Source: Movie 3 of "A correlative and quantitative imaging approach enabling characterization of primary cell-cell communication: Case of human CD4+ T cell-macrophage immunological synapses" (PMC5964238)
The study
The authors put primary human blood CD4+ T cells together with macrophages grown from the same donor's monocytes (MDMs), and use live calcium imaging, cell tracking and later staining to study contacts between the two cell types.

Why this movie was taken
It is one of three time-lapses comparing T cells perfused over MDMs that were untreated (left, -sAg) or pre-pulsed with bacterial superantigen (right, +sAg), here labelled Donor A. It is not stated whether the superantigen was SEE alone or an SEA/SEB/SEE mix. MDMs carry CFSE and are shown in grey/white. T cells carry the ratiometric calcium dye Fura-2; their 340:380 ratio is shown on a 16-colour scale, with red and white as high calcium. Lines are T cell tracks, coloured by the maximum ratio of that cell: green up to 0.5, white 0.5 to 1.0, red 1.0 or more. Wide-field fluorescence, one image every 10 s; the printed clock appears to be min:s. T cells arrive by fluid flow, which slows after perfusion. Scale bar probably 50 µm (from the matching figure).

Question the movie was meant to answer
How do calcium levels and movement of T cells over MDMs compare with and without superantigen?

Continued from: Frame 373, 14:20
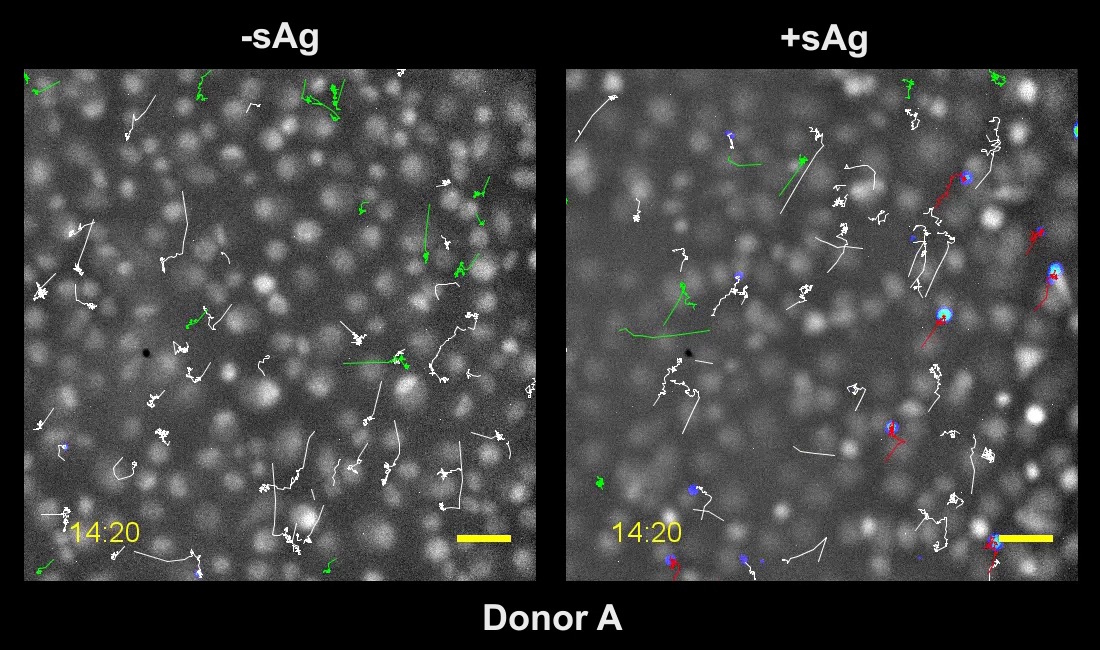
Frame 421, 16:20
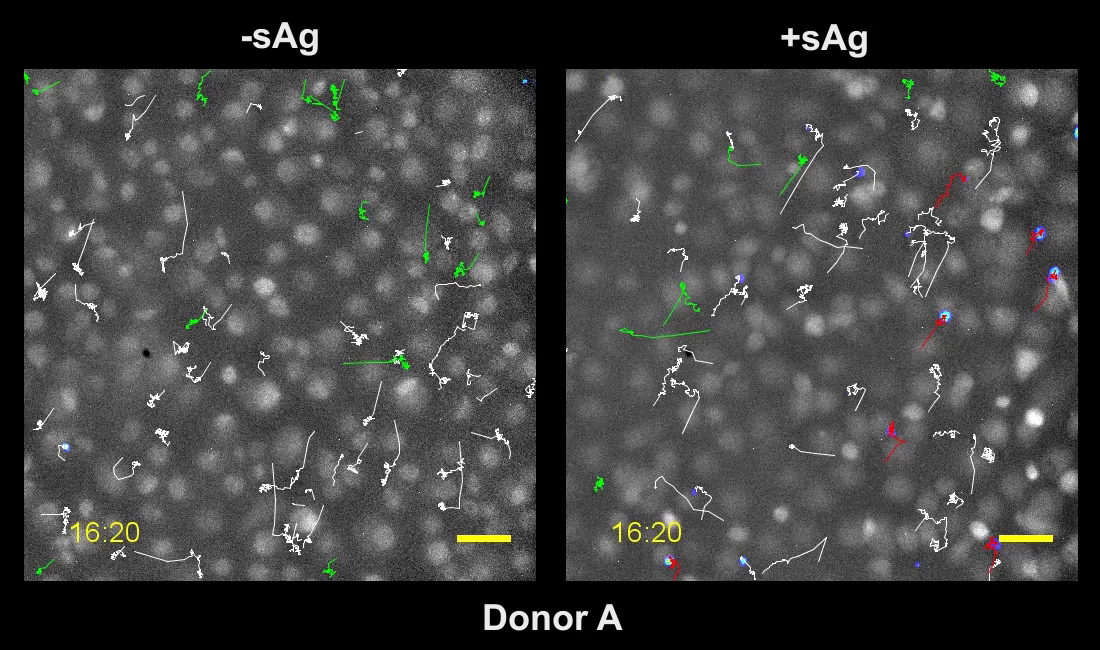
Individual T cells on pulsed macrophages are cycling through separate calcium episodes, with most still held in place. The repeat responder that was almost dark at 14:20 is clearly raised again by about 15:10-15:20 and still raised at 16:20, its third strong rise at nearly the same spot. Stop-start receptor signalling, with ORAI1 reopening between spells of pump clearance, could produce this, though slow intrinsic oscillation is also possible. Its neighbour against the bright macrophage stays raised, while the steadiest responder now looks somewhat lower. Three other 1.0-or-above cells wind down to dark or a low signal: the former crawler, the stationary cell that flared at 13:40, and the one whose third episode ended by about 14:40. Yet another near the lower edge, low since 13:20, brightens from 15:20 to 16:00. These opposite changes argue against focus as the main cause.

A 0.5-1.0 cell flashed around 14:40, faded, then rose again by 16:20, so partial responders can fluctuate too.

On untreated macrophages, one 0.5-1.0 cell, low from 14:00, climbed to mid-scale at 14:50 and has held it for about 90 s, near the brightness of the weaker pulsed-side responses. Background signalling can therefore last, though no track there reaches 1.0. Spots in the dim corner of that chamber come and go between single frames, so they are probably unstable ratios rather than a sustained response.

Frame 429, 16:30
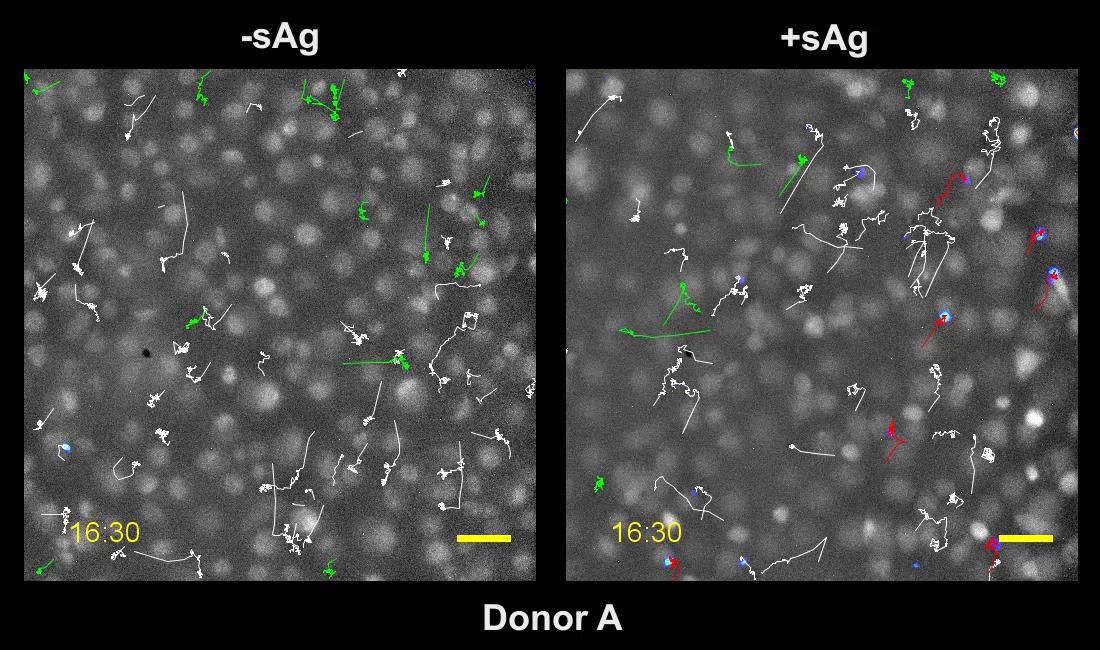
The T cells on both sides essentially hold their state over these 10 s, as expected when calcium episodes last tens of seconds to minutes. On pulsed macrophages, the repeat responder, the cell against the bright macrophage and its neighbouring steady responder all stay raised and in place, so their ORAI1 entry is probably still offsetting clearance by pumps. The weaker cells keep low signals, and no clear new response begins.

On untreated macrophages, the mid-scale 0.5-1.0 cell persists, while the spot in the chamber's dim corner shrinks to a faint speck. That spot has flickered from frame to frame, so its change probably says little about calcium. One recent arrival there gains roughly 6-7 µm, which is fast for crawling and suggests weak residual flow, and another short track appears. No untreated track reaches 1.0, so the contrast between sides is unchanged.

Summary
Superantigen links macrophage MHC class II to certain T cell receptor Vβ segments, bypassing peptide specificity; in other work this triggers store release and ORAI1 calcium entry. Both chambers began almost without T cells (00:00), which flow then delivered in straight runs; most afterwards jittered or crept locally. On pulsed macrophages, one T cell had already stopped by 01:50, over a minute before its Fura-2 ratio rose at 03:00-03:30. It peaked until about 04:50, then eased to a plateau lasting minutes, favouring sustained entry over a single store release. Others switched on strongly around 05:40, 06:20, 08:30-09:00 and 09:50; the 05:40 cell lit within about 20 s of settling. From about 08:30 individual cells faded and recovered while staying nearly in place, and two more of the same class rose clearly only at 13:40 and after 15:20. All seven 1.0-or-above tracks had started by 05:40; none was added later. A further T cell, cut off by the pulsed chamber's edge, signalled repeatedly but was not tracked. Untreated T cells lit rarely, but three showed clear low-to-mid-scale rises after 11:30, one lasting from 14:50 to the end. Receptors, ORAI1 and pumps were not imaged; their roles are inferred.

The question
The movie answers the calcium part fairly clearly for this donor, and the movement part only partly. At 16:30, seven T cells on pulsed macrophages had tracks reaching 1.0, against none on untreated ones, although the untreated side had at least as many tracks. Strong responders were still a minority. Frames 03:30 and 08:30 show bright responses only with superantigen; 12:10 and 16:30 show it still leads, but each has an untreated exception. The difference is one of frequency and strength, not all-or-none: the companion movies of donors B and C, with the same track colours, show some 1.0-or-above tracks without superantigen too, though several times more with it. Spontaneous ORAI1-linked signals are known in human T cells without antigen (PMC5747518). Strong responders mostly stayed within a few micrometres while lit, but many low-calcium T cells on both sides were also confined, so a superantigen-specific arrest is not established. Flow, unequal arrival times and the lack of replicate fields for this donor limit the comparison.

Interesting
1. Calcium episodes recurred at one site: on pulsed macrophages one T cell had three strong rises (06:20, 11:50, about 15:10) and another three (09:50, 12:00, 14:00), with little displacement. An untreated cell also rose twice (12:30, 13:40), more weakly. This may be intermittent receptor signalling in a lasting contact, or intrinsic oscillation; naive mouse CD4+ T cells on antigen-presenting cells also respond mostly by oscillating (PMC3784497). Recurrence: sure; cause: unsure. Test by imaging a ZAP-70 or contact reporter with calcium, and blocking Lck or ORAI1 mid-contact.

2. Arrest and calcium were separable: the wait between settling and calcium ranged from about 20 s to over a minute, one cell lit while still creeping, and it then stayed put as calcium fell (11:40-12:10). Integrin adhesion might hold cells independently of calcium. Moderately sure, since flow confuses stopping. Test without flow, with LFA-1 blockade or calcium chelation.

3. Strong responders were all fairly early arrivals, and most lay toward the side with brighter, crowded macrophages. This could mean local differences in superantigen or MHC class II, or simply longer observation and uneven delivery. Low confidence. Test by staining both molecules on the contacted macrophages, typing T cell Vβ, and aligning cells by landing time across fields.

